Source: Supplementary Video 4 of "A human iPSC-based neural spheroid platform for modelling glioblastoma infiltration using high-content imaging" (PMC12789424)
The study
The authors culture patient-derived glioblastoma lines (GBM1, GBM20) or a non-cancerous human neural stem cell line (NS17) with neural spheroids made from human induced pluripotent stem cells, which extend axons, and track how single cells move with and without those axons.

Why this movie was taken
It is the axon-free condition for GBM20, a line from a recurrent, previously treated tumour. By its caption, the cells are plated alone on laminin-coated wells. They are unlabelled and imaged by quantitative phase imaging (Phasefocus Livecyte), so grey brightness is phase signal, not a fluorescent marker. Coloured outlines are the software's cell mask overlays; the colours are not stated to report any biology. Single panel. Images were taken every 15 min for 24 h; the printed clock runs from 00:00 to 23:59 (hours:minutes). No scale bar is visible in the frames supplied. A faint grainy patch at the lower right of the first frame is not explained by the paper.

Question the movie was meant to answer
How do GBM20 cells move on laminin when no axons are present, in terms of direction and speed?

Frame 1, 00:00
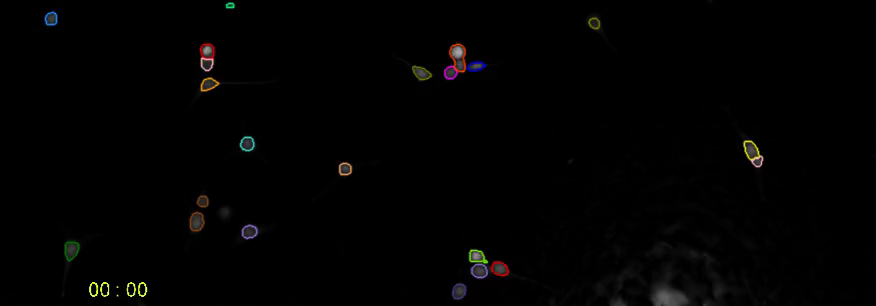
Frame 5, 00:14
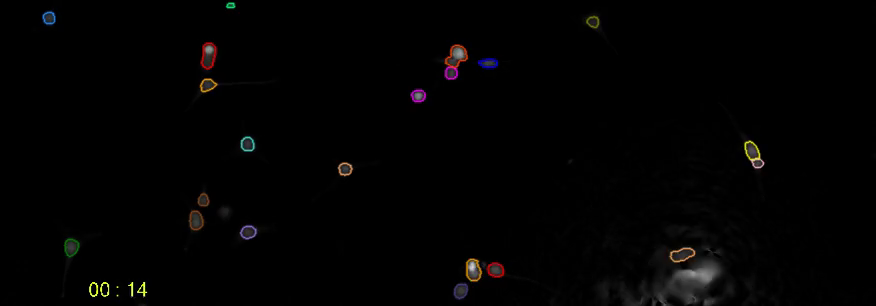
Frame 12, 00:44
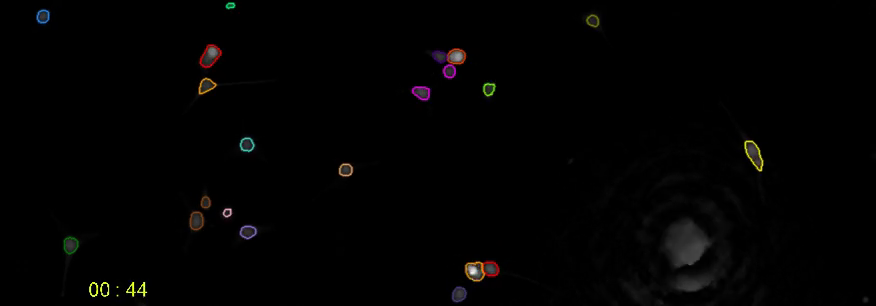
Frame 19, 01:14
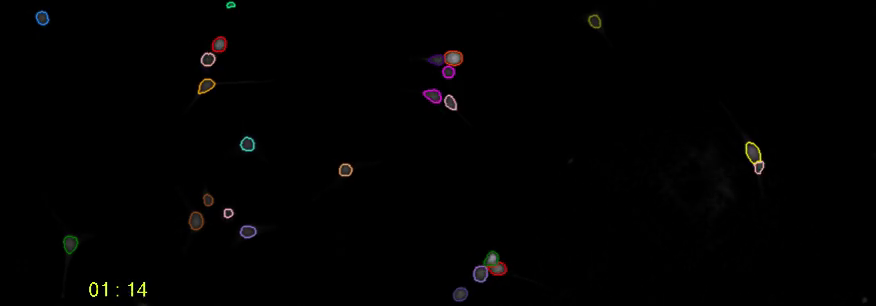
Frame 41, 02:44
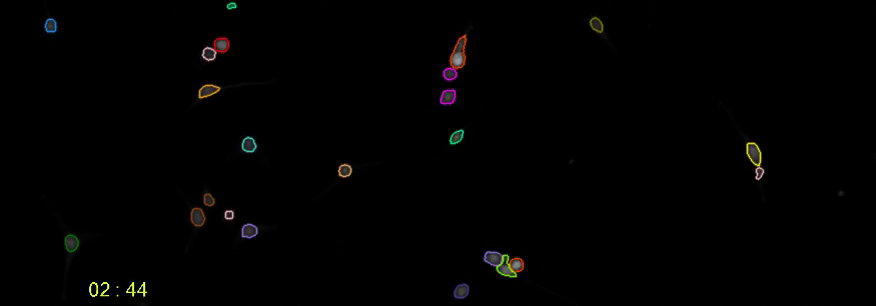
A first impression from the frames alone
A cell whose soma stays put extends one thin, nearly straight process throughout the 24 h. The notes call this cell anchored, but it is not inactive. In the close-ups the faint process tip enters only a little way at 00:00, is farther out by about 07:44 and 14:44, and farthest by 22:44-23:59. By eye the process grows from about three to about six soma-widths, while the soma ends almost where it began. The extension is slow and roughly steady, unlike the 15-min bursts of the mobile cells. GBM20 may therefore hold two states on laminin: soma-moving cells, and cells that keep the soma fixed while building a long process, as neurites or tumour microtubes do. In other glioma work, long thin protrusions mark stationary, network-forming cells; that this process belongs to that class is inference. Soma tracking would score this cell as immobile and miss the growth.

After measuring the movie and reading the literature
Parked tumour cell grows a long arm
One glioblastoma cell on laminin kept its body almost still for a day while one of its two thin arms about doubled in reach, fastest late in the film; whether it was about to move or had settled cannot be told.

The observation holds for one cell. An isolated GBM20 cell keeps its soma within about 3 um for 24 h while its right-hand process goes from about 49 to 104 um, measured from the soma centre (scale provisional). It is the only doubling among 6 processes measured through the film on 5 anchored cells; the other 5 gained about 5 to 16 um.

Several checks favour real outgrowth. A fixed speck shows under 1 px of drift and stable intensity. The distal track is black before 10 h. Shaft brightness hardly rises while most of the reach is gained, and a codec refresh at frame 251 does not move the tip. One goes against it: at higher thresholds no lengthening shows until about 20 h. The early growth therefore rests on very faint signal in a black-clipped video, and only raw phase data can exclude a fainter thread.

The first account needs two corrections. Growth is not steady: about 1.2 um/h for 13 h, about 5 um/h from 16.5 to 22 h, then nearly a pause. And the cell is bipolar, with a second process present from the start that fades at the end. The soma looks teardrop-shaped toward the growing process late on, by eye.

What this means is unsettled. I slightly favour a long leading-process phase of neuron-like stop-and-go migration. Two precedents, found by eye, support it: one GBM20 cell that starts with a long process and then runs along it, and one GBM1 cell that extends a process and slides its body after it. But the focal soma never followed, none of the 5 anchored cells with measured processes left its place, and the orange cell's process was already long when filming began. A lasting stationary state remains a serious rival. Neither a tumour-microtube identity nor a two-state population is shown: no marker, no network, one growing cell.

The paper's Figs 2 and 3, its supplementary captions and the text passages read score direction and speed only. Soma tracking does miss this growth. Nearest in print is PMC13606977, which tracks glioblastoma protrusion tips apart from the body on laminin; neuron-like translocation and growth-cone-like tips are described in glioma, and process length can part from body motility. What is left as new is one 24 h example in GBM20.

I class it as a new example of a known behaviour. Longer recording, raw phase data and a microtubule or GAP43 stain would decide.

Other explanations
1. STABLE STATIONARY STATE WITH A NEURITE- OR MICROTUBE-LIKE PROCESS (about 37%). For: focal soma within about 3 um for 24 h; 5 of 5 anchored cells with measured processes stayed within 9.4 px net; no lasting retraction. Two other processes also lengthened modestly, purple 39 to 52 um and brown 45 to 61, so growth may be graded. Against: 5 of 6 processes gained only about 5-16 um (yellow up 95 to 101, cyan 34 to 39, focal lower-left 61 to 73); the orange cell with a similar shape became mobile; no network or contact forms; no marker.
2. CONTRAST, FOCUS OR COMPRESSION ARTEFACT accounts for most of it (about 7%). For: 1-2 grey-level signal, black clipping, no growth at thresholds 2-3 until about 20 h, codec refresh at frame 251. Against: speck stable, other processes not lengthened alike, tip not moved by the refresh.
3. SCRATCH, MATRIX FIBRE OR RETRACTION FIBRE (about 2%). Against: joined to the soma from the start, tip advances outward, soma did not retreat.
4. STRAY NEURON OR DIFFERENTIATED CELL (about 4%). The caption says cells were plated alone; no marker can test it.

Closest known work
Nearest: PMC13606977 (passages opened). Patient-derived GDC40 glioblastoma cells on laminin or fibronectin; cell-body centre, protrusion tips, number, maximum length and lifetime measured by time-lapse, with a model adapted from neuronal polarisation. Same: protrusions tracked apart from the body on laminin. Left as new: one GBM20 cell with a near-immobile soma and one growing process for 24 h, which the passages read do not describe.
PMC9723066 (passages opened): review of neuron-like locomotion, branching migration and translocation in glioma; TMs at the invasive front likened to growth cones. Same class of behaviour; mostly in brain.
PMC12916726 (passages opened): neurosphere cultures; cells move along TMs at 6.5 um/h against 1.8 um/h free; growth-cone-like tips discussed. Differs: networks linking neurospheres.
PMC9103681 (passages opened): TM length and cell-body movement measured separately; ROCK inhibition lengthens TMs while body motility falls. Differs: drug-induced, 3D.
Abstracts only: PMC7490296 and PMC11790904 (neurons alternate process extension and soma translocation); PMC11457690 (2D TM culture).

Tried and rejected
Connected-component tip tracking failed late because the faint shaft breaks; a corridor measure tolerating 8-px gaps replaced it, which is more permissive for faint signal. 'Yellow down' was excluded from the full-film count (131 um at 0-2 h, near the hologram-like patch; afterwards 42 to 48) and 'green UL' for erratic values (62, 26, 58, 62, 70, 70). A brightening near 17.3 h is a codec refresh at frame 251. A GBM1 anchored cell showed no clear growth, against a noisier background. The NS17 thread may be a tether. Still cells are not special to GBM20: among full-length tracks, which favour still objects, net shift was under 5 px in 4 of 12 for GBM20, 1 of 5 for GBM1 and 5 of 11 for NS17, some possibly dead cells. No statistics: too few cells. A check's analysis crashed and was rerun in a check.

